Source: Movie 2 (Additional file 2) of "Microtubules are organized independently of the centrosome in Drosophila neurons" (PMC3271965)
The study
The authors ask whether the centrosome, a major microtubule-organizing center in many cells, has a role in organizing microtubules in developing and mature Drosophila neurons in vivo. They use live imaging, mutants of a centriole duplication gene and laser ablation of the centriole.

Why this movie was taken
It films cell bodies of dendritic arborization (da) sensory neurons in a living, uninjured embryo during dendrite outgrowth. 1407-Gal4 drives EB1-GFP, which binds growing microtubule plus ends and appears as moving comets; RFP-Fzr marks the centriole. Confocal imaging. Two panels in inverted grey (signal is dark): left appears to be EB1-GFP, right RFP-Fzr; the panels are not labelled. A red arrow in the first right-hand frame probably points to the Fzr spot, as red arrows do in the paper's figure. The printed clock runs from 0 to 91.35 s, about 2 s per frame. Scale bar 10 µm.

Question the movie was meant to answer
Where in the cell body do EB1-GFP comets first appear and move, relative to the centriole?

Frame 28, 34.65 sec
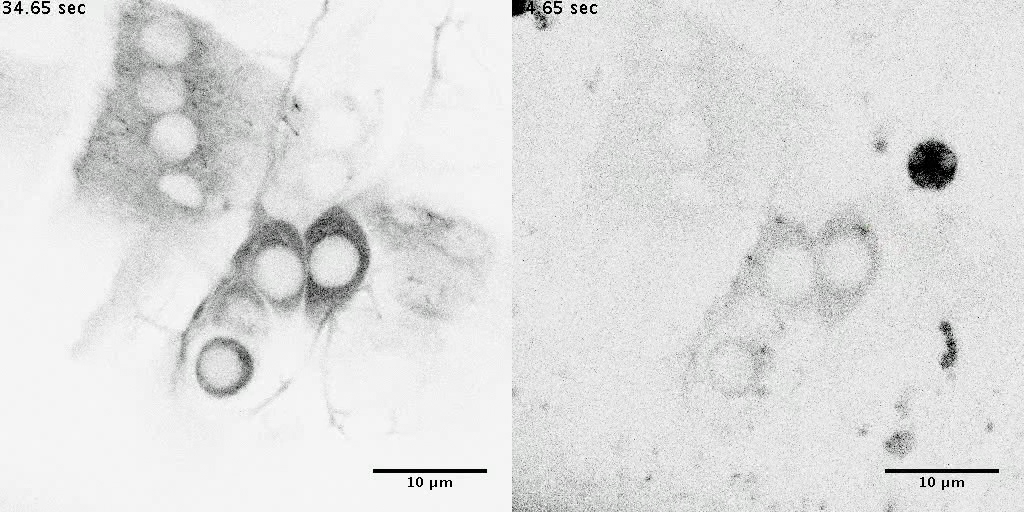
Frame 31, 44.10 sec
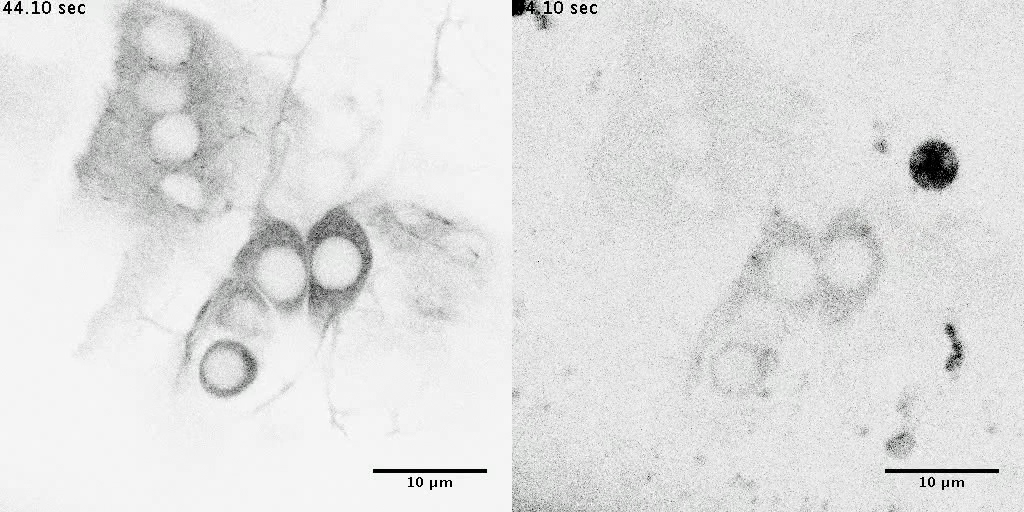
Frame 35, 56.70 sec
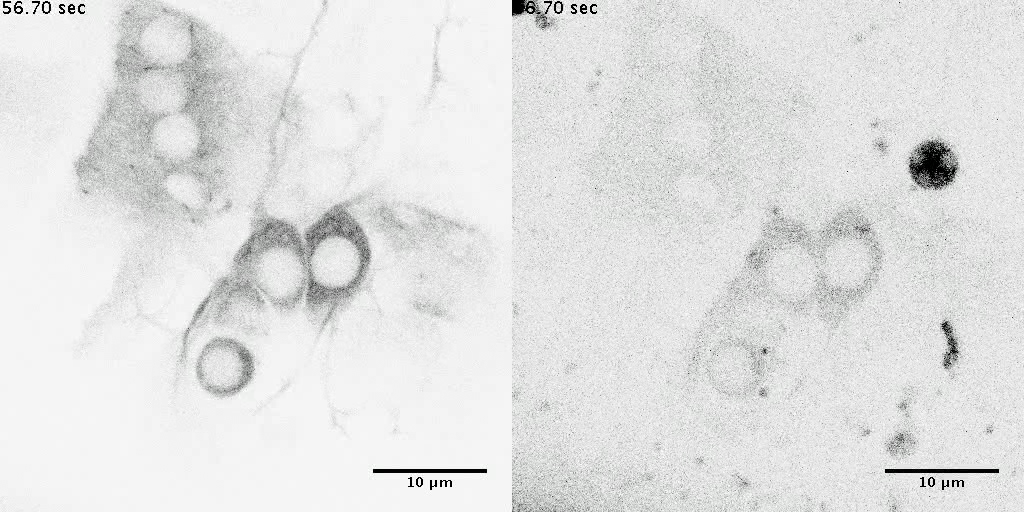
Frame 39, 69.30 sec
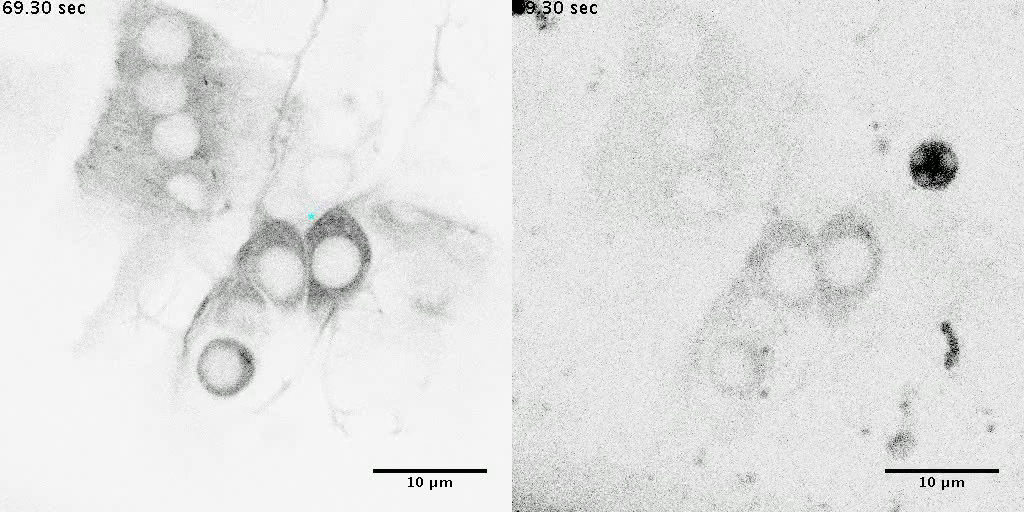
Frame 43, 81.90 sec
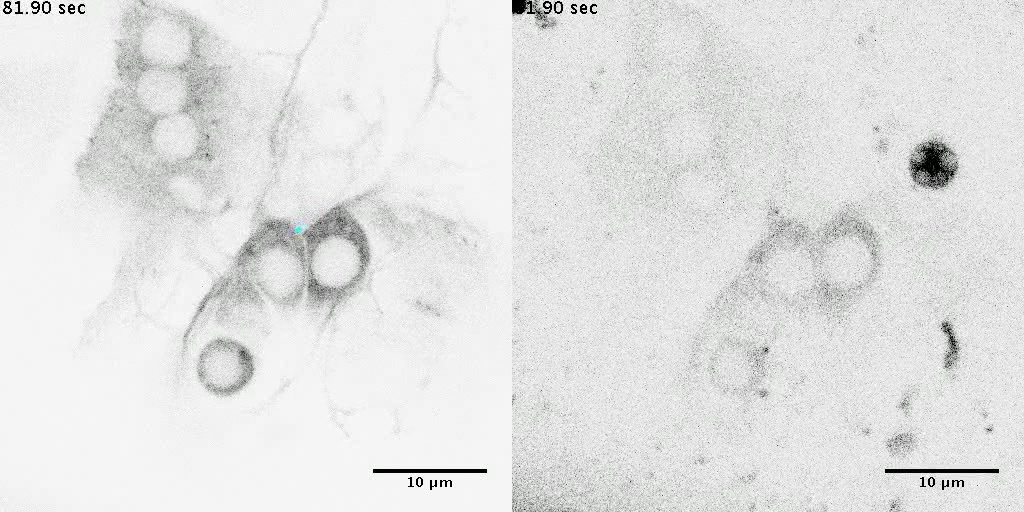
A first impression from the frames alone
A Fzr-positive speck moves into the dendrite base and stays there, while the same cell's flank speck does not move. Seen: the upper RFP-Fzr speck is steady until about 28 s, shifts roughly 1.2 µm relative to its nucleus by about 41 s, and then stays near the dendrite base to the end. The flank speck stays behind, so whole-cell drift does not explain the move. Inference: it could be a mobile centriole, a separated daughter centriole, or a Fzr-positive particle carried on microtubules. The run-then-stop pattern suggests capture at the dendrite entry. If it is a centriole, its position cannot be a fixed organizing site. If not, RFP-Fzr spots alone are not reliable centriole markers in these cells.

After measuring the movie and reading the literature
Centrosome-marker speck shifts into a dendrite base
In one fly embryo neuron, one spot of a centrosome marker shifted about 1.5 micrometres from the cell body into the base of what looks like a dendrite and stayed there, while the nucleus and four other bright spots in the movie hardly moved; what the spot is was not tested.

Missing tests first: nothing here identifies the speck as a centriole, places it in depth, or shows what moved it. The displacement itself is real in the image plane, in one speck of five bright ones in this movie, in one cell, once; none of four well-resolved specks in Movies 1, 3 and 5 did the same.

In the unmarked neuron of the pair, a red RFP-Fzr speck sits above the nucleus for about 25 s, shifts into the base of the upper process between about 25 and 41 s, and remains there to the end. Against the cell's own nucleus it moves 1.60 µm, with scatter of 0.1-0.25 µm before and after. The run is 1.33 µm in 15.75 s, about 5 µm per minute. The arrowed spot, the flank cluster and two lower spots move at most 0.5 µm. Green shows nothing matching, so bleed-through is unlikely.

One set of measurements cuts against a clean run. While the speck moves, two lower specks dim and then recover, and the soma's green signal drops about 10% at the run's end. Focus probably changed then. A focus change alone does not easily explain intermediate positions at three successive frames, or why the speck did not return when the lower spots recovered, but it keeps two specks or an overlying cell in play.

The process is probably a dendrite: one EB1 track in it runs toward the soma. The speck may be a centriole, since Fzr binds interphase centrioles through Spd2 and neuronal centrioles here lack detectable gamma-tubulin and vary in place. I lean modestly to a transported particle, because centrioles filmed in dendrites of other animals move at no more than 0.18 µm per minute. Those are long-term rates in ciliated neurons, so the comparison is weak, and nothing read shows Fzr on organelles. "Capture" at the dendrite entry is untested.

The paper's conclusion is not weakened; a mobile centriole would fit it. For this cell, a single Fzr spot should not be taken as proof of a fixed centriole. The text and figures examined do not report the movement, and ten searches were not exhausted but found no match. Nearest is the mouse olfactory study. Deciding test: RFP-Fzr with a core centriole protein and an organelle marker in fast volume time-lapse.

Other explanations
1) Mobile centriole, or one of two separated centrioles, of this neuron, about 0.25. For: specificity of the marker in other cells; neuronal centrioles here lack detectable gamma-tubulin and vary in position. Against: speed; 0 of 4 well-resolved specks in S1, S3, S5 ran. Some of those do creep: S3 0.55 µm net, and S5 0.42 µm net or about 0.8 µm between raw first and last positions.
2) Speck of an overlying or enwrapping cell, about 0.18. For: the GFP version is expressed in all cells, and non-neuronal spots are common in the field. Against: the track follows the neuron's outline into its process. Not excludable from one apparent optical plane.
3) Focus change or tilt bringing a second speck, or another part of one structure, into view, about 0.12. For: lower specks dim in f26-31 and green steps down at f30. Against: positions at f27, f28 and f29 are intermediate; the lower specks recover by about f33 while the upper speck does not return.
4) Whole-cell drift, splice or green bleed-through, about 0.03. Against: nucleus-relative tracking, no frame-difference jump at the run, no green counterpart.
"Capture at the dendrite entry" is untested: 1 stop in 1 cell, followed for about 50 s.

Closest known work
Nearest: PMC9064291 (opened in passages): centriole groups migrate in mouse olfactory neuron dendrites, max 0.18 µm/min, citing 0.076 µm/min in C. elegans. Same: centriole-marker puncta moving in dendrites. Differs: ciliated cells, core centriole marker, far slower. What would be new is only a fast single shift of a Fzr speck in a non-ciliated fly neuron, 1 event. PMC3271965 (source, opened): same cells and marker, position only. PMC8205063 (opened in passages): mobile Golgi outposts in larval da dendrites; different marker and stage. PMC7394546 (opened in passages): the centrosomal protein Plp and gamma-tubulin at somatic Golgi in da neurons; says nothing of Fzr in the passages read. PMC5007356 (opened in passages): Fzr recruited to centrioles by Spd2; no da neuron data in the passages read.

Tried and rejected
Phase correlation of the nucleus crop returned near zero and was replaced by a circle fit. The random-seed search was not informative because seeds fell on the same few specks, and the first seeded search found nothing, probably because its threshold was inflated by the printed scale bar; it was repeated with a robust threshold. In a check the S3 and S5 run values (1.58 and 2.53 µm) were set aside: early S3 positions jump, probably onto the printed arrow, and the S5 nucleus fit was unstable (SD 0.64 µm) while its raw run was 0.31 µm. In a check fainter seeds in S1, S3 and S5 gave net shifts up to 3.9 µm; in S3 some of these were at 8-10 SD along the nucleus edge. They were judged tracker hops or the printed arrow but not verified frame by frame. Process identity: one EB1 track runs toward the soma (about 9 to 7.7 µm, f27-31), fitting a dendrite, one event only. My first draft said the other specks were unchanged during the run; a check shows the lower two dim, so the focus rival was raised.

